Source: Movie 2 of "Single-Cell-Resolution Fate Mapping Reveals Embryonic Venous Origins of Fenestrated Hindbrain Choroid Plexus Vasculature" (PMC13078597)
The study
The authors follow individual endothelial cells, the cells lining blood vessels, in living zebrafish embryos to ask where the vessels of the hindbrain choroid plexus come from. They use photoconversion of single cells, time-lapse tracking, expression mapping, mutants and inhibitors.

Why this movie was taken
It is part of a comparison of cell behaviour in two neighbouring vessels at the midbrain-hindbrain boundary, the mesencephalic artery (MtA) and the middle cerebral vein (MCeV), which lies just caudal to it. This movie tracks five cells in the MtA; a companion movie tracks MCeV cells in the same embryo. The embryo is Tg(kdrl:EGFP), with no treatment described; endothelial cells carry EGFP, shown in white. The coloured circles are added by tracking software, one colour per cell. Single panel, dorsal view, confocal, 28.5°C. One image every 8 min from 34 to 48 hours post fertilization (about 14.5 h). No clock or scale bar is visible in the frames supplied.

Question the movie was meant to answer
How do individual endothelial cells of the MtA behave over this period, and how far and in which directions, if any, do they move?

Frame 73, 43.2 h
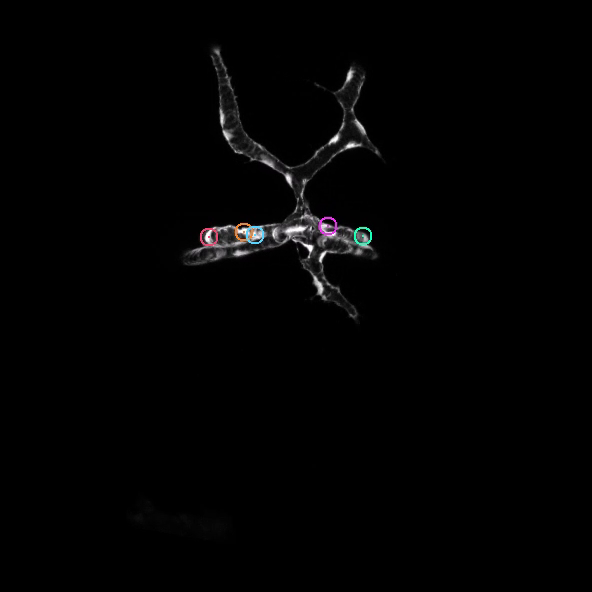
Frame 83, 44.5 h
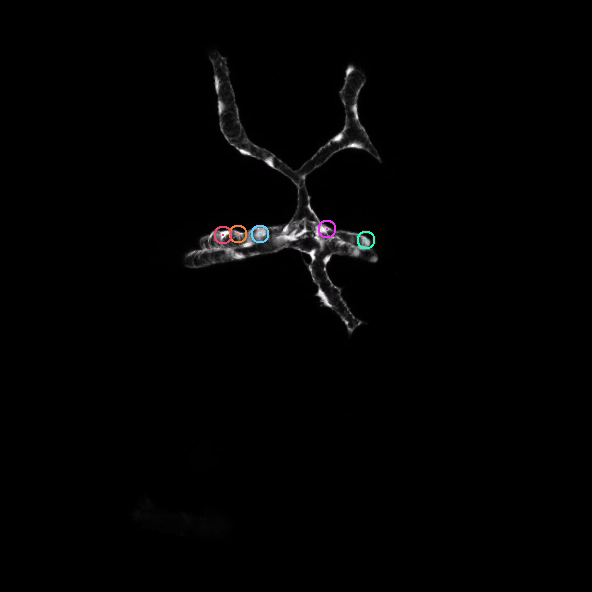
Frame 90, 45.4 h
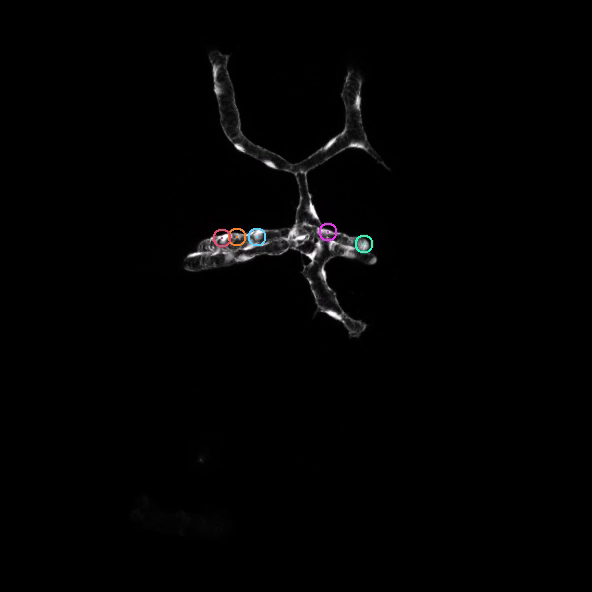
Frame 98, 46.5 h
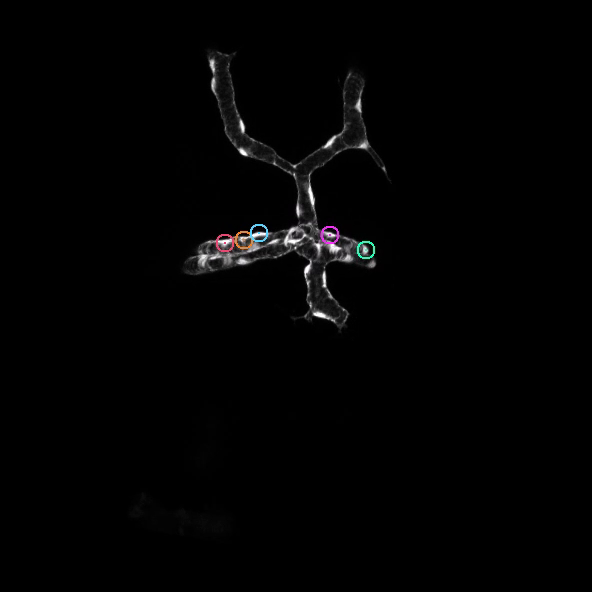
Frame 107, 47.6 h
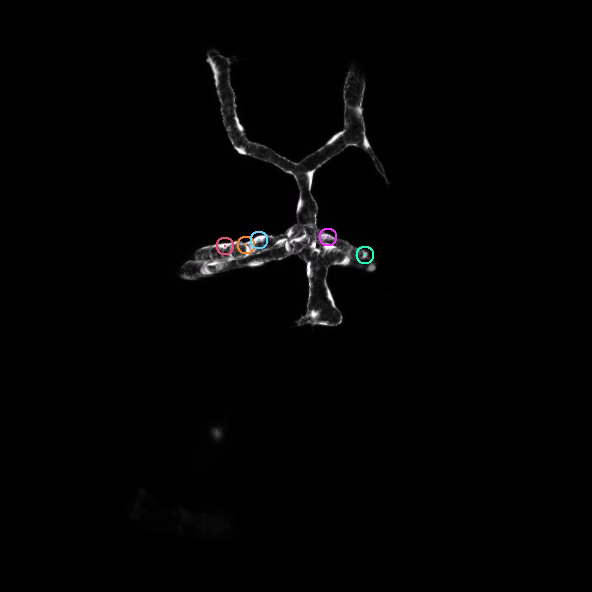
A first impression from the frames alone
A constriction travels from the junction to the fork and into one branch. Frames: the narrowest point lies just above the junction at about 43.2 h and close to the fork at 44.3 h. It is in the branch beside the fork at about 45.9-46.7 h, and the tissue behind it reopens. That branch is wider again by 48.0 h. Ordinary pruning narrows a segment until it disconnects; here narrowness moves over hours, at a pace like that of cell bodies. Inference: a cell-poor or contracted stretch of wall may be moving along the vessel. Independent narrowing events could look like travel.

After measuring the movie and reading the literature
A brain vein narrows and reopens in sequence
In one zebrafish embryo a short brain vein narrowed to about half its width and reopened over a few hours while its lining cells were migrating, and the branches at its fork narrowed at overlapping, partly later times.

This rests on one event in one embryo, and the tests that would settle its cause are missing: no nuclear, junction, actin or lumen label, no flow, no z-stack and no second embryo of this age. I also did not run a shuffle test of the order or a lead-lag test of cell bodies against width. The test that was run, moving against standing dips, did not decide.

What is seen is that the short vein trunk between the dorsal midline junction and the two rostral branches narrows and recovers. Its projected width falls from 20 px at 41.8 h to 8-10 px around 43.4-44.4 h and is 14-16 px by about 46-46.5 h, at two thresholds, with no splice in the movie.

Travel is only partly supported. The waist stands still for most of that time, then shifts up a short way; by eye a bright spot at the waist reaches the fork between frames 82 and 83 with an open lumen behind it. From 20 px below the fork to 28 px into the left branch, narrow periods are ordered in time, centred from frame 77.5 to frame 99. But trunk and branch are narrow together in frames 70-94, the branch's narrow point first moves toward the fork, all three arms narrow, and positions further out break the order. On the right path two standing dips fit better than one moving dip; on the left, three do.

The companion movie is the same stack with other cells circled. One tracked cell and two bright bodies leave through the fork, and two tracked cells enter at about frames 86-92, so the narrowest phase falls in one gap in cell traffic. That is a coincidence in time, n=1. Against it, the trunk was already at 11 px with a bright body still at the fork, and reopening began before the next cell body entered; brightness follows width near the fork (0.84-0.85) but weakly elsewhere, and the right branch is dim yet wide.

The paper reports the migrations but I found no mention of the pinch; its stills straddle it. The only independent movie shows in-place pruning and no travelling pinch, in a later window. Reversible local narrowing during endothelial rearrangement is already shown in intersegmental vessels, and pruning papers describe stenosis with cells leaving. What is left as new is the place and the overlapping order. Repeated imaging with nuclei, junctions and a lumen dye would be the test.

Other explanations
1. One travelling cell-poor or contracted stretch (about 15%). For: ordered timing from s=-20 to +28 and the bright spot rising at frames 80-83. Against: coexisting minima, backward movement in the branch, right-branch narrowing, weak correlation away from the fork, undecided model fits.
2. Local active circumferential contraction, in place (about 10%). For: reversible local narrowing of this sort is shown in intersegmental vessels (PMC12848307). Against: no actin label; this lasts hours.
3. Passive deflation from a pressure or flow change (about 10%). For: 3 of 3 arms are narrow near frames 80-84. Against: more distal parts of both branches stay wider; flow not measured.
4. Projection or segmentation artefact (about 5%). Two thresholds agree for the trunk. Flattening or twisting out of plane cannot be excluded in a single maximum projection, above all for the shallow branch dips.
5. Ordinary pruning of the trunk: rejected, it reopens and stays connected. Loss of a side channel beside the trunk before about frame 72 may account for part of the early fall in width.

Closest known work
Nearest: PMC12848307 (opened in passages). In zebrafish intersegmental vessels incoming cells displace neighbours, a cell transiently wraps the whole circumference and then unwraps, and local reversible narrowing accompanies circumferential actin. Same: reversible local narrowing during rearrangement. Left as new: this vessel, and an overlapping order of narrowing from trunk to fork and branch, in one event.
PMC8918813 (opened in passages): cell exchange and proliferation set segment diameter; average calibre, not a transient pinch.
PMC3795766 (opened in passages): Y-shaped branch, unicellular stage, lumen collapse, then detachment; no reopening.
PMC4401649 (opened in passages): lumen collapse and cells leaving a pruning segment; ends in disconnection.
PMC4401640 (opened in passages): stenosis before retraction, possibly triggered by cell emigration; regression.
PMC13723401 (opened in passages): flow and collective migration in a vein plexus; no travelling pinch in the passages read.
PMC8318303 and PMC3419171: search listings only, not opened.

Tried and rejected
Movie 1 as a replicate: rejected, same stack. Automated closed-lumen detector after about frame 82: it jumps to wall pixels, rows not used. Automated fit to the pink circle: scores at or below 0.33, replaced by direct views. Absence of cell bodies as a sufficient cause: rejected by the dim, wide right branch. Narrowing confined to the trio's side: rejected. Ordinary pruning of the trunk: rejected. The travelling-dip fit as proof of travel: rejected, because standing-dip models fit about as well.

